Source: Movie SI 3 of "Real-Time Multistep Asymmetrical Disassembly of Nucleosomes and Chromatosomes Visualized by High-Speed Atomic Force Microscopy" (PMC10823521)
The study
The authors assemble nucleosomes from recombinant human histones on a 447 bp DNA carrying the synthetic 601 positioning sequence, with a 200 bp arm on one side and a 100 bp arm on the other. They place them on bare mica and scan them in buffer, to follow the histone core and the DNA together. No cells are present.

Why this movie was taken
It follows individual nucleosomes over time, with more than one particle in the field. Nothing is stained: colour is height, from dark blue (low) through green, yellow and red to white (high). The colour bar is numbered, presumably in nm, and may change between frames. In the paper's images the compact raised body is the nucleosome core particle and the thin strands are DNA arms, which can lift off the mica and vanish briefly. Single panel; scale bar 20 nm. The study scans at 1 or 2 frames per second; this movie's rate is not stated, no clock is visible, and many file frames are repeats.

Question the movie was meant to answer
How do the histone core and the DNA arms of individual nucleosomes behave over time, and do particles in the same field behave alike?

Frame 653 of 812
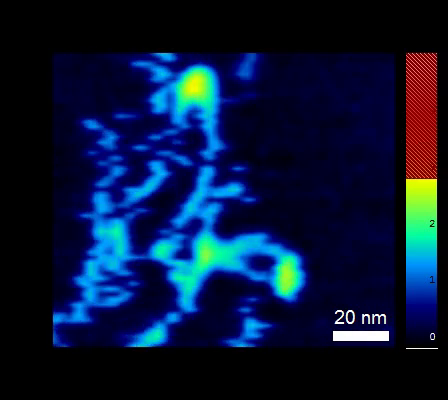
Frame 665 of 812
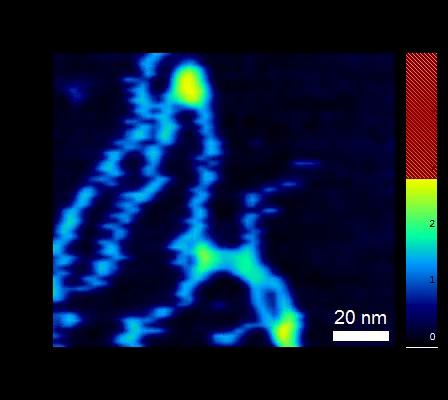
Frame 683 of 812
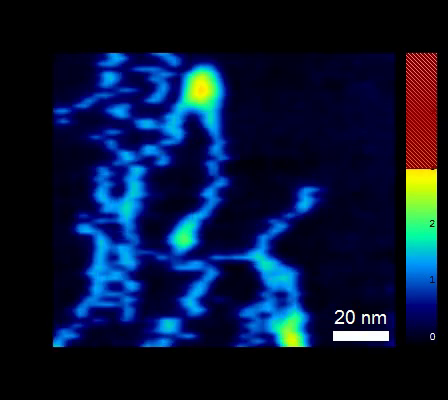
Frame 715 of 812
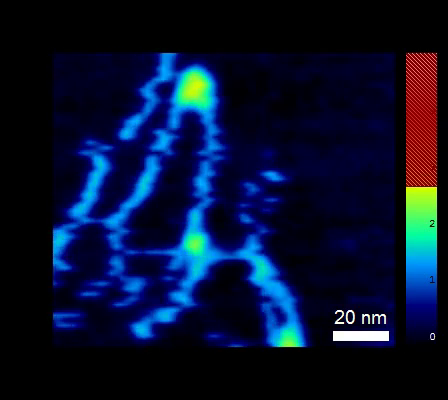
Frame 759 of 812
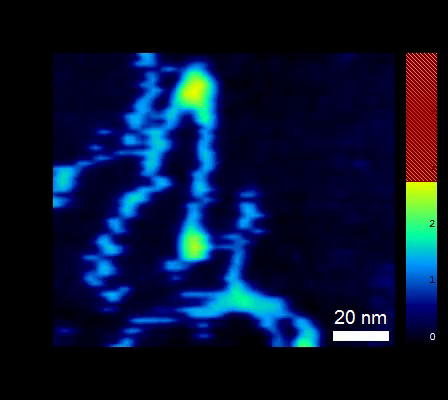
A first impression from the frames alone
A small histone-like bead repeatedly joins two DNA molecules and ends on the neighbour's strand rather than where it was first seen. Seen: the lobe sits at the first particle's arm junction from the split, is reached by the neighbour's strand by 665, stays on that strand when the molecules part (683), rejoins the first particle's DNA (693-739), loosens (759), rejoins (777) and finally separates (795). It often reads 2.5-2.8 nm when a second DNA is attached. Known: histones are strongly basic and can hold more than one DNA. Inference: incomplete histone complexes may bridge DNAs and possibly change molecules without a chaperone. Because the lobe was visible on the first particle before the neighbour opened, a net transfer between molecules is a real possibility. Folded or crossed DNA, or two different lobes merging and parting around 665-683, could imitate this.

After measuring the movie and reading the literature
Shed histone piece switches to neighbouring DNA
In one recorded event, a small piece probably of histone, shed by one nucleosome, is joined to both its own DNA and a neighbour's DNA on and off for about ten seconds, and is last seen on the neighbour's strand.

The event is single, and two parts of the first reading do not survive. The bead is not reliably taller when two DNAs meet it (2.43 against 2.28 nm, p = 0.21), and its final parting rests on three scans, of which only one (803) is clear. What it is made of, and whether it is the same material throughout, would need labelled histones.

The rest stands. Two nucleosomes lie one above the other. At about 39 s the lower one splits into a large lobe, which moves right with its loop of DNA, and a small bead left where its two arms meet. The authors label the bead an ejected histone dimer gliding along its linker. In 22 scans before contact it is 2.35 nm tall, above single DNA (median 1.13 nm) and paired DNA (at most 1.78 nm).

The upper nucleosome then opens and its arm reaches the bead at 659. In the 24 scans from 665, strands run from the bead both upward, toward the upper molecule, and rightward, toward the lower one, in 15. In 6 only the upward strand is present (677, 683, 689, 695, 759, 803), in 2 only the rightward, in 1 neither. These counts shift with the threshold. At 677 the bead lies on a strand unbroken to the upper core, while its path to the lower core drops to 0.45 nm.

A swap of beads is possible but not seen. No scan near the switch has two, and the lower fork afterwards is as low as bare paired DNA. Against this, the upper nucleosome also shed material, with one 2.06 nm spot at 621, and the bright scan at 671 could be a merger. The bead keeps to a patch about 13 nm wide, so the mica may partly hold it: the first molecule leaves the bead more than the bead travels. It still moves more than the core above it.

No other opened movie (0 of 4) shows transfer from a known donor. In the chromatosome movie a bead appears where an arm meets an intruding DNA end and leaves with the intruder, but both core lobes persist, so its source is unknown. Beads between the two arms of one molecule occur in 2 of 4.

The source figure shows the bead and its last position but, in the passages read, not the change of molecule. Factor-free H2A-H2B exchange between nucleosomes is known from solution fluorescence. What is left as new is one imaged candidate for the joined step; bridging by direct contact and its cause are untested.

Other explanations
1. Bead held by mica while DNAs come and go past it (0.25). For: stays within about 13 nm while the tetrasome slides about 20 nm. Against: steps of 5.1 nm rms after 665, more than P1's 3.5, and about a 9 nm shift between 795 and 803. Mica and DNA contact may coexist.
2. A bead shed by P1 replaces the first (0.15). For: P1 falls from 3.8 to 2.8 nm at 609, a 2.06 nm spot lies on the upper arms at 621, and 671 is the brightest scan (2.81 nm), as a merger would be. Against: no spot above 1.60 nm in the arm zone at 627-659; P2 keeps none afterwards. A swap inside one 0.5 s scan cannot be excluded.
3. Folded, curled or crossed DNA (0.07). For: 1.80 nm at 795 is near the paired-DNA maximum of 1.78. Against: bead 2.0-2.8 nm in all other scans.
4. Wrong strand assignment, the upper strand being partly P2's arm (0.03). For: the arms touch at 521-527 and 627-633. Against: from 665 P2's upper arm is visible separately, and P1's strand is unbroken to the bead at 677.
Tip force could aid any of these and is untested.

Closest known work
Nearest opened: PMC10406861 (passages). smFRET shows H2A-H2B exchanging between nucleosomes without chaperone over tens of seconds, and proposes partly unwrapped DNA of one nucleosome as the carrier. Same: factor-free H2A-H2B movement between DNA molecules. Differs: solution, end state only, no image of the joined state. Left as new: one imaged candidate for that joined state, on linker DNA and mica, without re-entry into a nucleosome.
PMC10823521 (source, opened): same bead; change of molecule not stated in passages read.
PMC7881002 (passages): HS-AFM of H2A.B nucleosomes with two detached small histone complexes on DNA, and factor-free exchange by bulk assay. Same: detached dimers on DNA. Differs: no passage between DNAs in what I read.
PMC10516927 (abstract only): archaeal histone variant bridging DNA by tetramerising. PMC6238592 (abstract only): free DNA competes FACT off H2A-H2B.

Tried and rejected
Height rise on joining: rejected after regrouping by local strands (p = 0.21). Two simultaneous beads near the switch: none at 1.8 nm or above. Bead retained at P2's fork: none. Travelling bead on P1's arm: only 621. Drift: bead and P1 steps not positively correlated after 665. The upward-strand test cannot tell P1's strand from P2's own arm before 659, so it is used only after 665. Chromatosome movie as a full repeat: rejected, donor not seen. First crop cut the panel's top and was redone. Thresholds were chosen by eye and scans are serially correlated.

